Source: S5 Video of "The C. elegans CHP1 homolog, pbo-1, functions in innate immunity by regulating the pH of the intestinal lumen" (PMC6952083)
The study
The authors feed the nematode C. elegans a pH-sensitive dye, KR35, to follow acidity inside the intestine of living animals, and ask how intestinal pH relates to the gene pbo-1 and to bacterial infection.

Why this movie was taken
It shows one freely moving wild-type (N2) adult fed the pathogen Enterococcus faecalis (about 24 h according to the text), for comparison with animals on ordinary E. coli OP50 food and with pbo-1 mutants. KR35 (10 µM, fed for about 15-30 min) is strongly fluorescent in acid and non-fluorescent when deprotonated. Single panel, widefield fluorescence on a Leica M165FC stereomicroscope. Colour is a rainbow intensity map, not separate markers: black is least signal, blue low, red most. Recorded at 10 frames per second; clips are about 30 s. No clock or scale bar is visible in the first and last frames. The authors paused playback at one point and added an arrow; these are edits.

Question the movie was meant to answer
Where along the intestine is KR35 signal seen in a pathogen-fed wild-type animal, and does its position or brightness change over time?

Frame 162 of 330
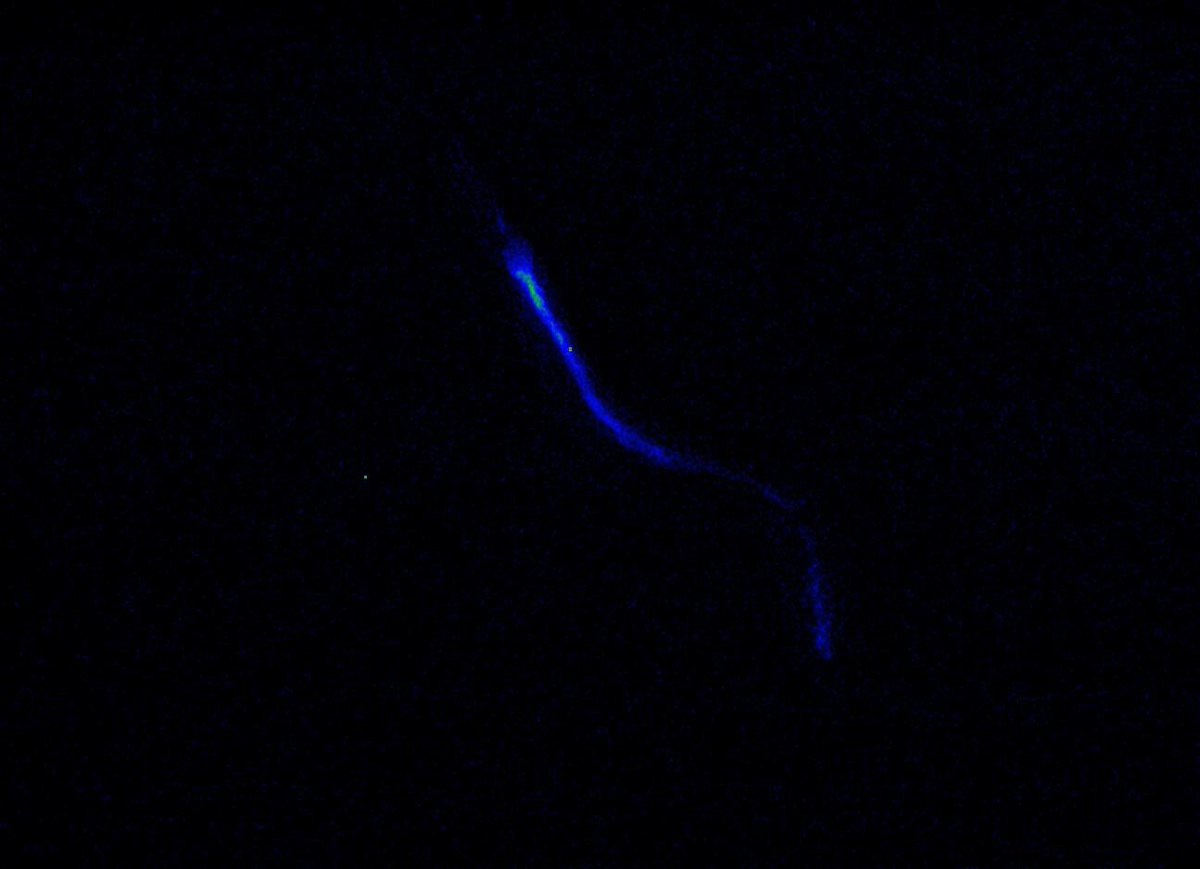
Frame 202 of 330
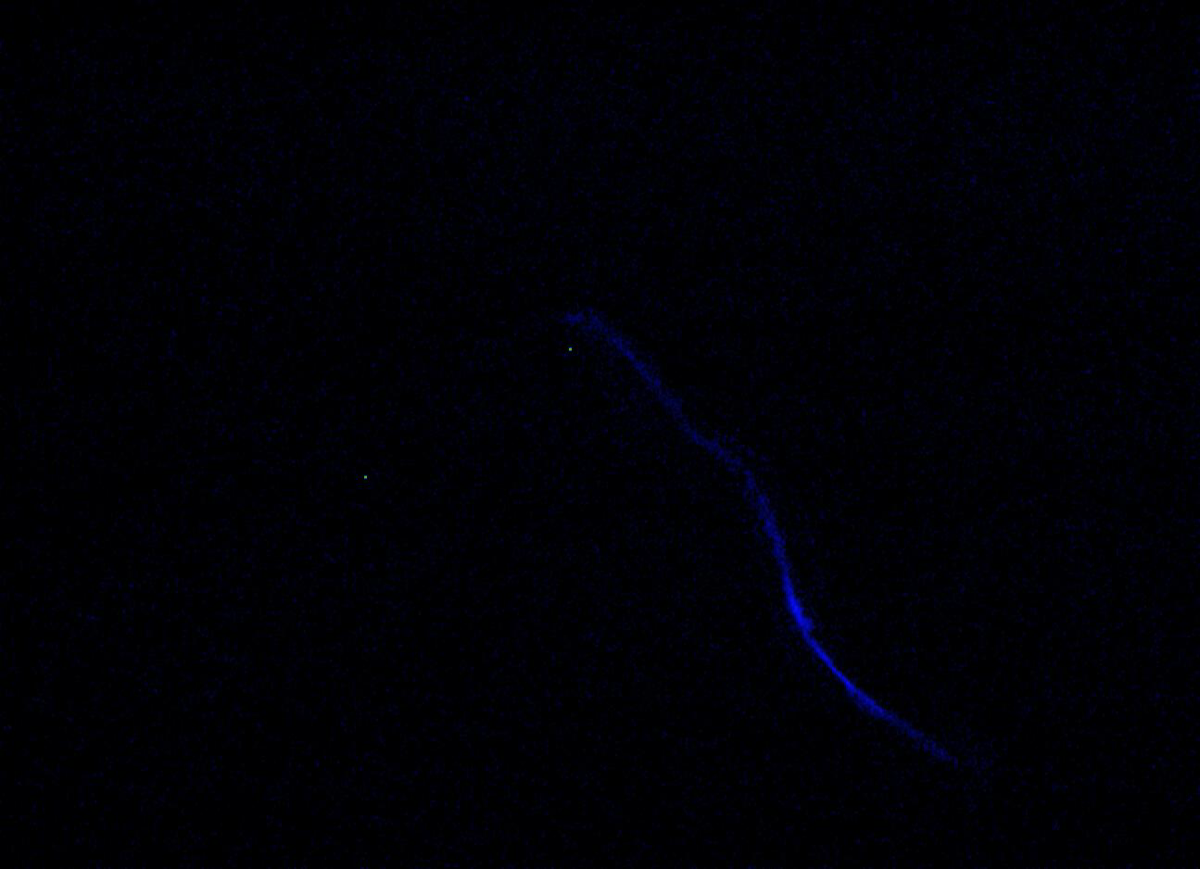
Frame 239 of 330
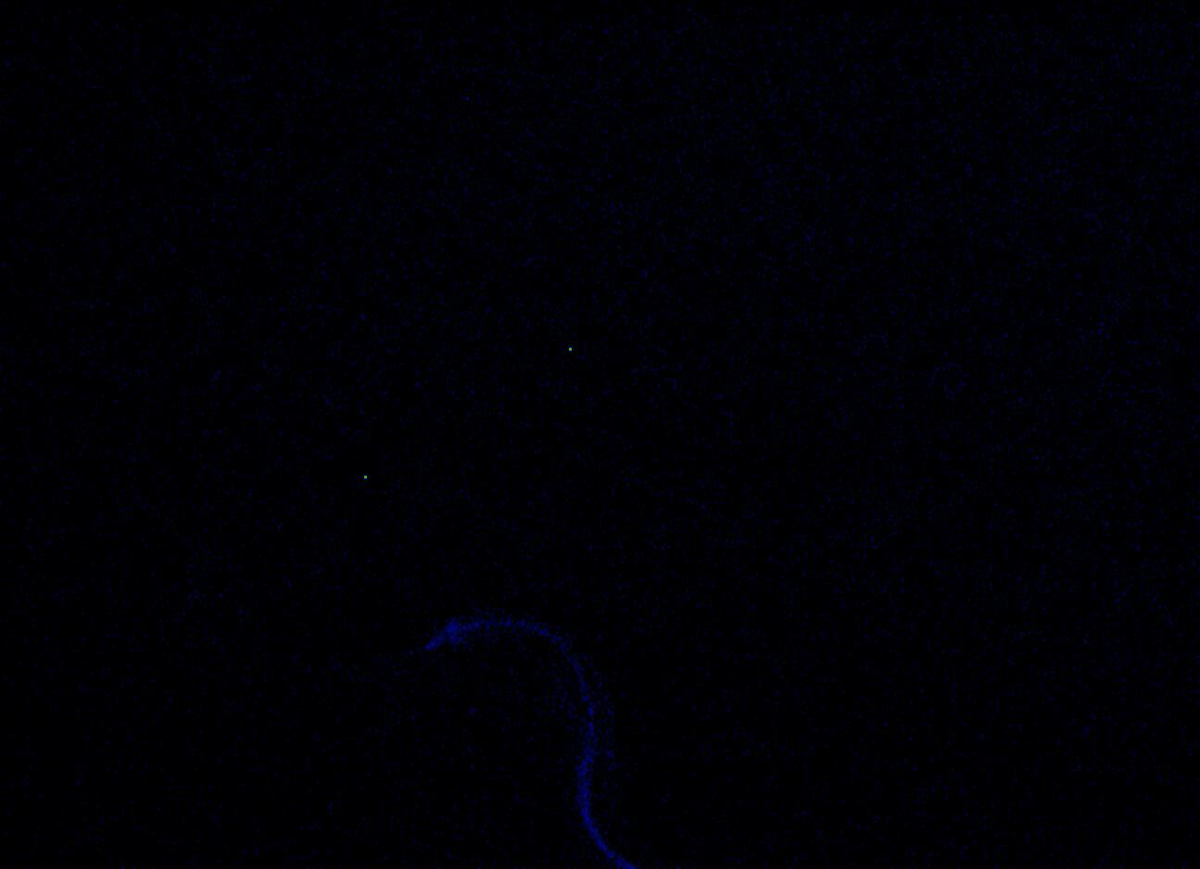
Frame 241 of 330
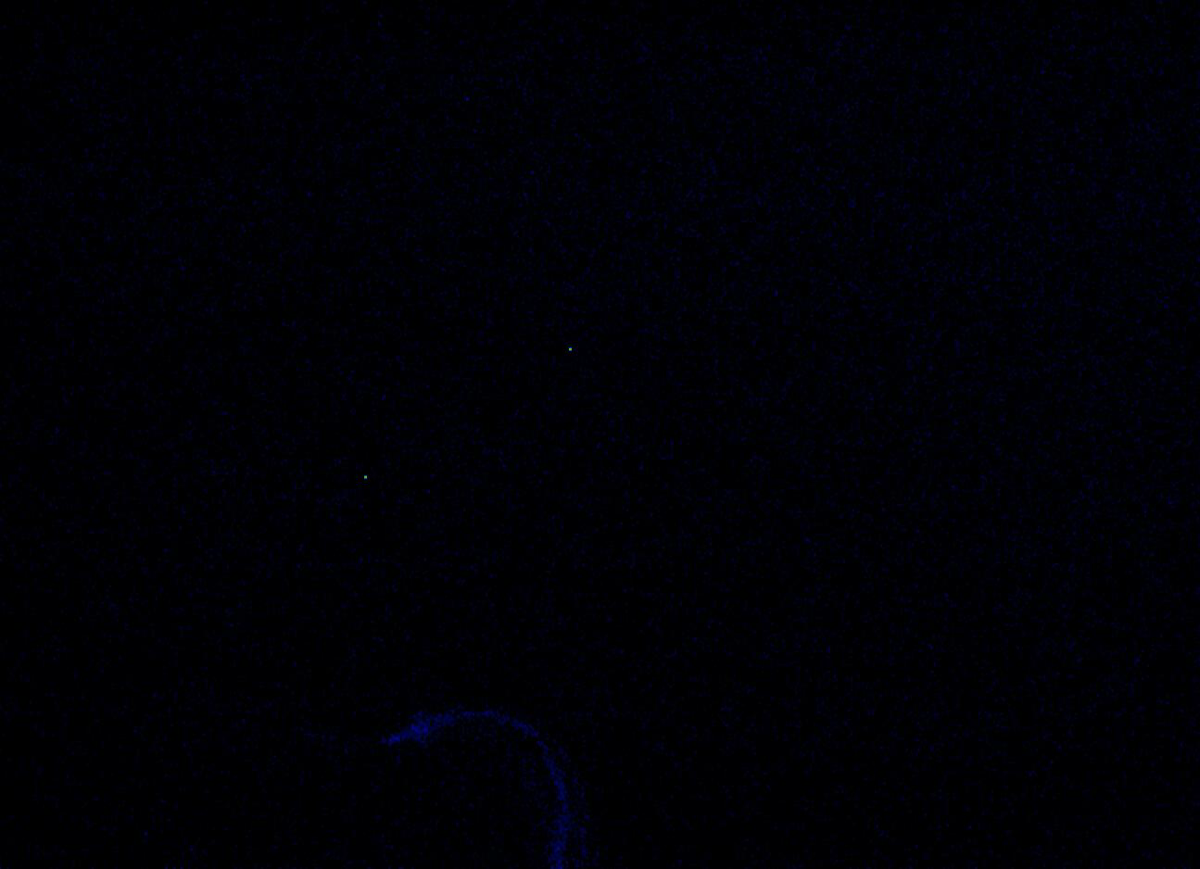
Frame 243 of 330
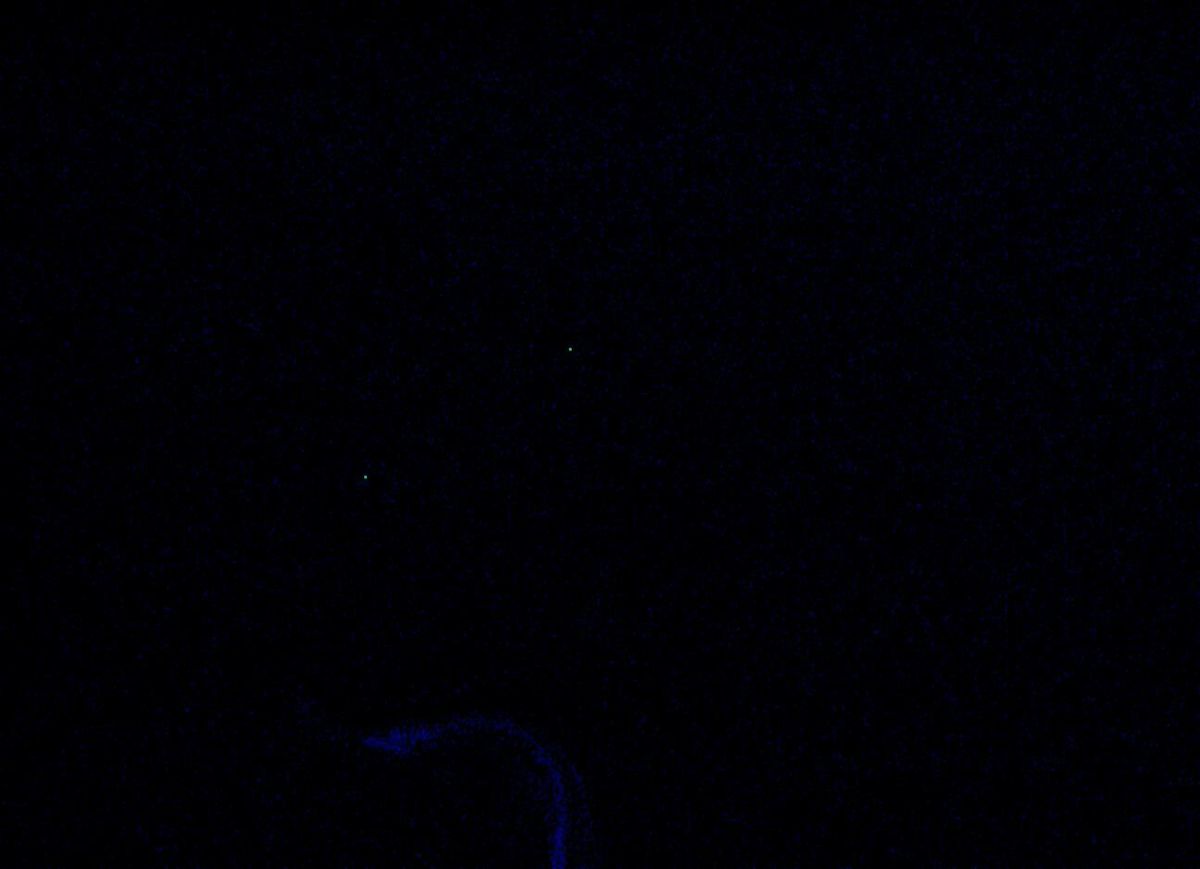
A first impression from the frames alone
The acid signal weakens while it returns, starting before the probable expulsion. In the frames, KR35 behind the pharynx is at mid-scale at frame 162, lower but spread broadly at 171, weaker at 180, and faint along the whole gut at 189. The gut behind does not brighten enough to match. The tail-tip drop read as expulsion comes at about frame 185 (about 15.5 s of animal time), so much of the loss seems to precede it. Inference: if total signal really falls first, expelled dye cannot be the main cause of the dimmer gut. Protons may leave or be buffered in the lumen during the return, or the dye may be diluted. Defocus during the reversal is the main rival.

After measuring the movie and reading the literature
Worm gut acid signal fades before contents move back
In one Enterococcus-fed worm, and in a similar form in one worm on ordinary food, over half of the acid-dye light from the gut was lost within a few seconds, much of it while the bright patch was still in the front half; whether this is lost acid or lost dye was not tested.

First the limits: the test that separates lost acid from lost dye, a second pH-insensitive dye, cannot be run here, and expulsion is not visible in any movie. The evidence is one event in each of two wild-type animals.

A worm empties its gut about once a minute. The posterior body contracts and pushes contents forward, they flow back, and some are expelled. In this Enterococcus-fed animal KR35 shows the forward push as a bright patch behind the pharynx.

The loss is real. Total gut signal is steady at 321k for ten seconds, rises to 380k at frame 123, then falls to 291k at 162, 165k at 180 and about 140k at 190. The pause is an edit. The fall begins at about 124, before the return, earlier than the reader said. Defocus does not explain it: stripe width hardly changes, bright area shrinks where blur enlarges it, and simulated blur keeps 83-90% against 44% observed. Real motion blur costs up to about 35%, but only in single frames.

Timing leans against expulsion as the main cause. The body shortens by about 10% at 118-123. If that is the posterior contraction, expulsion falls at about 179-189, and signal moves rearward at 182-186. By 180, 91% of the loss has happened, and from 162 to 180 the front half loses 98k while the rear half dims too. If the short phase already includes the anterior contraction, expulsion could be at 168-174, with 63-84% lost. The tail-tip drop at 185 is not there.

The OP50 animal in S1 repeats this in part: 1,155k to 510k, but only 60-67% before its second shortening, and the rear regains 66k while the front loses 230k. One forward excursion without shortening cost no net signal. The pbo-4 animal also halves, without a strong forward bolus, so neither the bolus nor the posterior contraction is shown to be needed. S4, S6 and S7 are unusable.

The best explanation is neutralisation of the lumen during the motor program (about 60%). It is expected: Kaulich et al. describe a once-per-cycle luminal pH rise to about 6, where KR35 is dark. It remains inferred, because dye could darken and then leave unseen.

The source paper shows a dim post-MAT panel in Fig 4 and measures only front-gut peak brightness. What is left as new is a whole-gut time course in two animals. Nothing here is specific to infection.

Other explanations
1. Expulsion is the main cause (about 20%). For: the tail drains over 117-168; expulsion may be earlier than estimated; in S1 a third or more of the loss overlaps its expected time. Against: 98k leaves the front half in S5 with no bright passage rearward. No persistent bolus is seen outside the tail, but this is weak: every third frame was sampled, small exceedances over the background 99.99th percentile occur at 168, 174 and 207, and dye on neutral agar should be dark anyway.
2. Mixing with more neutral luminal fluid (about 15% as sole cause). Dilution alone does not change an integrated total; mixing would act through pH.
3. Defocus, motion blur or display clipping (about 3%). Against: stripe width, shrinking area, blur simulation, and loss persisting through sharp frames. For: real motion blur costs up to about 35% in single frames.
4. Bleaching or uneven field (under 2%). Against: flat total for 10 s as the animal moved, then half lost in about 3 s.
5. Self-quenching: spreading should brighten the dye; argued, not measured.

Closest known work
PMC9374441 (Kaulich et al. 2022, opened in passages), nearest: luminal pH cycles between about 4.4 and 6.5, modelled H+ influx raises it to about 6 once per cycle, KR35 images pre/post-MAT at ±15 s. Same: dye and cyclic neutralisation. Left as new: an integrated whole-gut KR35 time course within one event, in 2 animals, and its order relative to rearward flow.
PMC9492717 (Suzuki et al. 2022, opened): retrograde flow, anterograde flow, then expulsion of gut contents. Same movements; no pH.
PMC6952083 (source, opened).
Pfeiffer et al. 2008 (PMC2350213) is not in the open collection. It, Allman 2009 and Bender 2013 are known here only as cited by Kaulich; they may already show the whole-lumen time course, which would remove the remaining novelty.

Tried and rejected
Largest-component segmentation dropped the tail at frame 165 and exaggerated the fall; replaced by a traced band. Whole-path body length was too noisy; replaced by signal-edge length, still unreliable at 186-195 and after 207. First full-movie inversion returned nothing. Looked for an expelled bolus: nothing persistent, but slight exceedances at 168, 174 and 207; my earlier statement that there were none after 165 was wrong. Tail-tip drop at 185 not found. Link to the posterior contraction withdrawn because of S3. S6 and S7 totals follow segmentation failure and say nothing.

